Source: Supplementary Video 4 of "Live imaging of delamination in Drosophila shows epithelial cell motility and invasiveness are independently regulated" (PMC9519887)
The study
Border cells arise in the follicle-cell layer around the germline cells of the egg chamber, and can leave that layer and migrate between nurse cells toward the oocyte. The authors film cultured egg chambers in different mutants and drug treatments to ask which cell properties leaving the layer requires.

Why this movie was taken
It is the drug-treatment test of whether border cell behaviour depends on actin. Cytochalasin D, which blocks actin polymerization, was added to the medium (25 µM). The supplement lists the cells as slbo mutant (slbo encodes a C/EBP transcription factor), but treated wild-type cells were also filmed, so the genotype is not certain. Top: green should be GFP driven by slbo-gal4 in border cells, with nuclei seen as dark areas lacking GFP; magenta should be the dye FM4-64, in the medium. Bottom: apparently the GFP channel alone, in grey. Anterior is left. One frame every 2 min, 0 to 60 min, clock at lower right. No scale bar.

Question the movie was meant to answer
When actin polymerization is inhibited, what do the border cells do over time in shape, movement and position?

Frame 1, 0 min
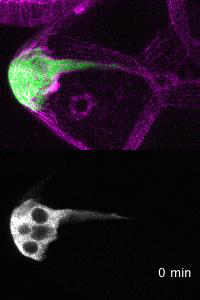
The border cells are still part of the follicle layer at the anterior tip of the egg chamber, but they already reach forward between the nurse cells. GFP fills their cytoplasm and leaves three round nuclei dark around a larger, greyer central region, which may be the polar cells with little slbo-driven GFP. The group's outer face follows the smooth curve of the chamber. From its inner side, one long, tapering protrusion, longer than the cell bodies are wide, runs posteriorly along a nurse-cell border outlined by FM4-64. The cells are therefore polarized toward the oocyte, while their bodies and nuclei remain at the tip.

In wild type, JAK/STAT signalling from the polar cells induces slbo and border cell fate. Guidance receptors then act through Rac to drive actin-rich protrusions, which grip nurse cells through E-cadherin, while myosin contracts the rear and the group detaches. The study reports that untreated slbo mutant border cells jostle within their cluster but form no protrusions. Such a long protrusion is therefore unexpected for a simple slbo mutant, so wild-type cells or some remaining slbo function are possible.

Cytochalasin D caps actin filament ends, so the test is whether the protrusion, the spread cell shape and the jostling need continual actin assembly, or whether they persist without it. At this point the protrusion is intact. One frame cannot show whether it is growing, held or retracting, or whether the drug has begun to act.

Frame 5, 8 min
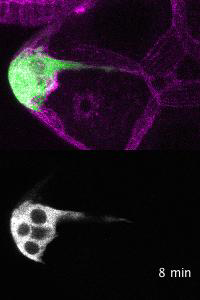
The protrusion is thinning without yet shortening. Over 8 min its shaft narrows and its GFP fades, most clearly midway, leaving a thicker stump at the cell body and a faint thread beyond it, while the tip stays at about the same distance along the nurse-cell border. The border cell is therefore probably losing cytoplasm from the shaft while its far end remains held, perhaps by E-cadherin contacts with the nurse cells. If the drug is already acting, this would fit a shaft whose actin is no longer replenished and which cannot resist cortical tension or squeezing by the nurse cells. Part of the midway gap could be the shaft leaving the focal plane, since the nurse-cell outlines also shift slightly.

The cell bodies neither advance nor jostle. The three round nuclei and the central dark region keep their arrangement, and the group's interior changes much less from frame to frame than in the study's untreated slbo mutants, whose nuclei and cell outlines shift every few minutes. Missing actin assembly would explain such stillness, so the drug is probably already acting. The group stays in the follicle layer at the anterior tip.

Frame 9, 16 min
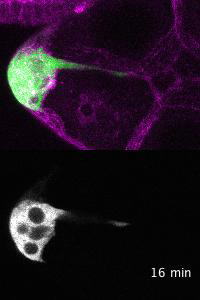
The border cell's protrusion keeps its far end in place while cytoplasm gathers near the tip. In the GFP panel the near half of the shaft fades to a short cone, but the overlay, which shows more of the protrusion, keeps a long tapered base that hardly shortens from 8 to 16 min, so much of that fading is probably a change of optical plane. The distal GFP lies farther out by 12 min and becomes brighter and thicker, forming a small bead just behind the tip. A faint GFP thread in the overlay still joins bead and base, so the shaft has not visibly severed.

Some cytoplasm is probably being squeezed out toward the tip, as expected if a thin tube loses the actin that supports it and surface tension or nurse-cell pressure pinches it at the middle. The nearly fixed tip still favours a held contact, although it could also simply lack the actomyosin pull needed to retract.

The tip gains no ground, and the cell bodies stay in the follicle layer with their nuclei almost motionless relative to one another. A persisting protrusion is therefore producing no forward movement, and the group lacks the jostling seen in untreated border cells.

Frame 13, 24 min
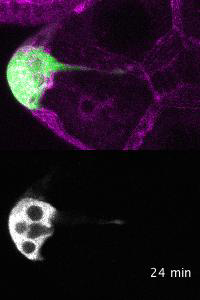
The border cell is now slowly losing its protrusion from the body end. In the overlay the GFP-filled base thins and draws in, and the GFP-filled middle of the shaft fades, although a tapered thread remains. The distal bead briefly appears nearer the body at 20 min but is back close to its old place by 24 min, while the faint thread still reaches about the old tip at 20 min. The far end is therefore still held, with no lasting slip. Cytoplasm is probably draining back into the body from a shaft that blocked actin assembly cannot rebuild. Some dimming could come from focus drift, but not the gradual thinning of the base in both panels. The slow pace argues against a strong contractile pull.

The group's inner face also begins to move toward the anterior tip as the base draws in, a first sign that the cells are flattening against the chamber's end. The nuclei do not exchange places, and the group stays in the follicle layer.

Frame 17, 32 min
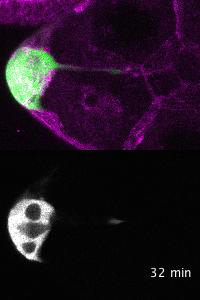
The border cell keeps drawing in the base of its protrusion, while the far end holds. In the overlay, the tapered, GFP-filled base shortens, mostly from 26 to 32 min, until it ends in a blunt corner on the cell body, with only a hair-thin thread leading to the distal bead. The bead's brightness fluctuates, but it stays at the same distance from the nurse-cell border beyond it. Draining and retraction are therefore separable here: cytoplasm leaves the shaft while the far end stays put, probably held by adhesion or wedged between nurse cells, with little actomyosin pull to reel it in.

The group's inner face also becomes smoother and recedes toward the anterior tip in both panels, as expected if cortical tension rounds cells that cannot rebuild actin-supported extensions. The small nucleus nearest the anterior edge fades by 30 min and the central grey region widens outward; nurse-cell outlines change too, so this is probably a shift in focal plane rather than cell rearrangement. The other nuclei keep their order, and the group remains in the follicle layer.

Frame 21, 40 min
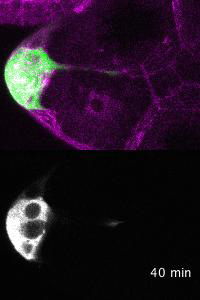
The far end of the protrusion begins to yield: after 32 min the GFP-filled bead lies nearer the cell body, and by 40 min it has moved in by about a third of a nuclear diameter, while the nurse-cell border beyond it stays put. This is movement within the nurse-cell cleft, not tissue drift. A thread still joins bead and body. The bead dims until 38 min in the GFP panel and recovers by 40 min, so its brightness there is not a steady measure of draining. Cytoplasm is probably being drawn back along the thin tube by tension now that new actin assembly cannot refill it.

The base keeps a small point in the overlay but does not lengthen again, so the shortening seen by 32 min lasts. The border cells are not rebuilding their protrusion. In the GFP channel the corner at the base softens into a rounded inner face.

The central dark region looks rounder and the nucleus at the group's lateral end looks smaller while nurse-cell outlines shift, so I read these as a different optical section, not rearrangement. The nuclei keep their order, and the group stays in the follicle layer.

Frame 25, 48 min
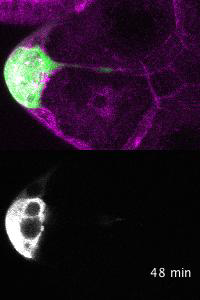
The border cell's remaining protrusion is still slowly collapsing, without carrying the group forward. In the overlay, the GFP-filled bead creeps toward the cell body between 40 and 48 min, by about a tenth of its distance from the base, while the nurse-cell border beyond it does not move. A faint streak in the GFP panel still reaches about the old tip position. Cytoplasm is therefore probably sliding back along a thin membrane tube whose end may remain held. Drainage driven by cortical tension, without new actin assembly to refill the tube, would fit this slow creep.

The bead nearly vanishes from the GFP panel by 46 min yet stays clear in the overlay, along with the tapered base. The panels probably differ in optical depth, with the GFP panel closer to a single plane, so the bead has left that plane rather than emptied.

The central dark region is now larger than the round nuclei, and its GFP rim is thin on the group's inner side. A similar large dark body lies at the centre of the study's untreated clusters, which favours a GFP-poor polar cell over a border cell nucleus, though neither is labelled. The nuclei keep their order, and the group stays in the follicle layer.

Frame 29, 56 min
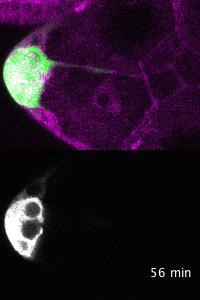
The border cell still keeps its remnant protrusion as a thin tether that neither regrows nor pulls the group off the follicle layer. The GFP-filled bead keeps retreating toward the cell body, by nearly half a nuclear diameter over these 8 min. The nurse-cell border beyond it shifts the same way by much less, mostly in the last frame, so tissue drift explains only a small part. The bead is therefore sliding back within the cleft between the nurse cells, at about the pace seen before or slightly faster.

The tapered base looks a little blunter by 56 min, while GFP still runs along a straight, unbroken thread to the bead, now somewhat fainter and more drawn out. This fits cytoplasm slowly leaving a tube that too little actin assembly can refill or extend.

The nucleus at the group's lateral end enlarges and then shrinks again without moving relative to its neighbours, so the optical section is probably fluctuating. The cells still do not jostle, and the group makes no forward progress.

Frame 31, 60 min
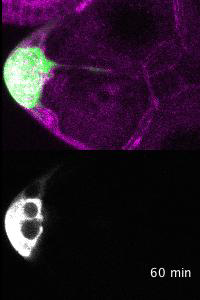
The border cells end the hour still in the follicle layer at the anterior tip, with a thin remnant protrusion that has neither regrown nor been fully reeled in. The thread between base and bead is fainter by 60 min, and the bead lies slightly closer to the body while the nurse-cell border beyond it does not follow. Cytoplasm may therefore still be draining inward, but the bead lay slightly farther out at 58 min, so this last step is within the frame-to-frame scatter. The base is pointed again, so the blunting at 56 min did not last. The nucleus at the lateral end fades and the nurse-cell nucleus changes outline, which suggests another focal shift.

Over the whole movie, the border cells lose the jostling that untreated clusters show: their nuclei never change places. The protrusion thins, its base draws in by about 32 min, and its bead then slides back, while the group flattens slightly against the tip. This is as expected if cell movement and a filled protrusion both need continual actin assembly. The failure to detach is harder to attribute to cytochalasin D, because slbo loss alone could cause it.

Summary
Border cells normally leave the follicle layer by extending actin-rich protrusions between nurse cells, gripping them through E-cadherin and contracting the rear. Even before they leave, untreated cells jostle within the group. Here, with actin polymerization blocked, the cells stay almost motionless: nuclei keep their order for the whole hour, and the group remains in the layer. At 0 min one long, GFP-filled protrusion reaches posteriorly along a nurse-cell border. By 16 min its shaft has thinned, leaving a tapered base and a distal bead of cytoplasm. The base draws in, mostly between 16 and 32 min, while the bead holds its place.

From about 32 to 60 min the bead slides back by more than one nuclear diameter, while the nurse-cell border beyond it barely moves, so drift does not explain the retreat. A thin thread and pointed base remain at 60 min. The group also flattens against the anterior tip, losing about an eighth of its depth in the overlay and about a fifth in the GFP panel, so focus may contribute to the latter. Probably, tension drains and slowly shortens a tube that actin no longer refills.

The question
With cytochalasin D, the border cells stop moving within their group, lose most of their protrusion, flatten slightly and do not advance. Movement: frame-to-frame change inside the group is about a third of that in the study's untreated slbo mutants and under half of that in wild type, and what remains is mostly slow flattening and focal shift. Shape: the shaft thins from 0 to 16 min, the base shortens by 32 min, and the bead then retreats. Position: the nuclei remain at the tip throughout. The loss of movement is the effect best tied to actin, because untreated slbo mutant cells do jostle although they do not detach. The failure to detach could come from slbo loss alone. The protrusion is puzzling, since untreated slbo mutants are reported to make none, so the genotype remains uncertain. The time of drug addition is not shown, and this is one egg chamber.

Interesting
1. The protrusion thins and its base drains before its distal bead moves. The tip may be anchored while tension pinches the tube. I am fairly sure of the sequence, less of the cause. Z-stacks with membrane and E-cadherin markers, with E-cadherin knockdown or laser cutting of the thread, would test anchoring.

2. FM4-64 is concentrated in a patch on the group's inner face at 0 min, and the patch covers less area by 32 to 60 min. Dye signal across the field rises, so bleaching is an unlikely cause. Folded membrane or a dye-filled gap against the nurse cell may be smoothing out as the cells flatten. I am unsure, because focus and the brightening GFP overlay could also shrink it. A genetically encoded membrane marker in z-stacks, with and without drug, would help.

3. A neighbouring anterior follicle cell carries faint GFP that rises about 2.5-fold over the hour and does not join the group. Border cell GFP also brightens, but it is partly saturated, so I cannot say whether the neighbour gains relatively more. It may have weak slbo-gal4 activity, reflecting graded JAK/STAT signalling, or be coming into the optical plane. STAT reporter and Slbo staining would test this.

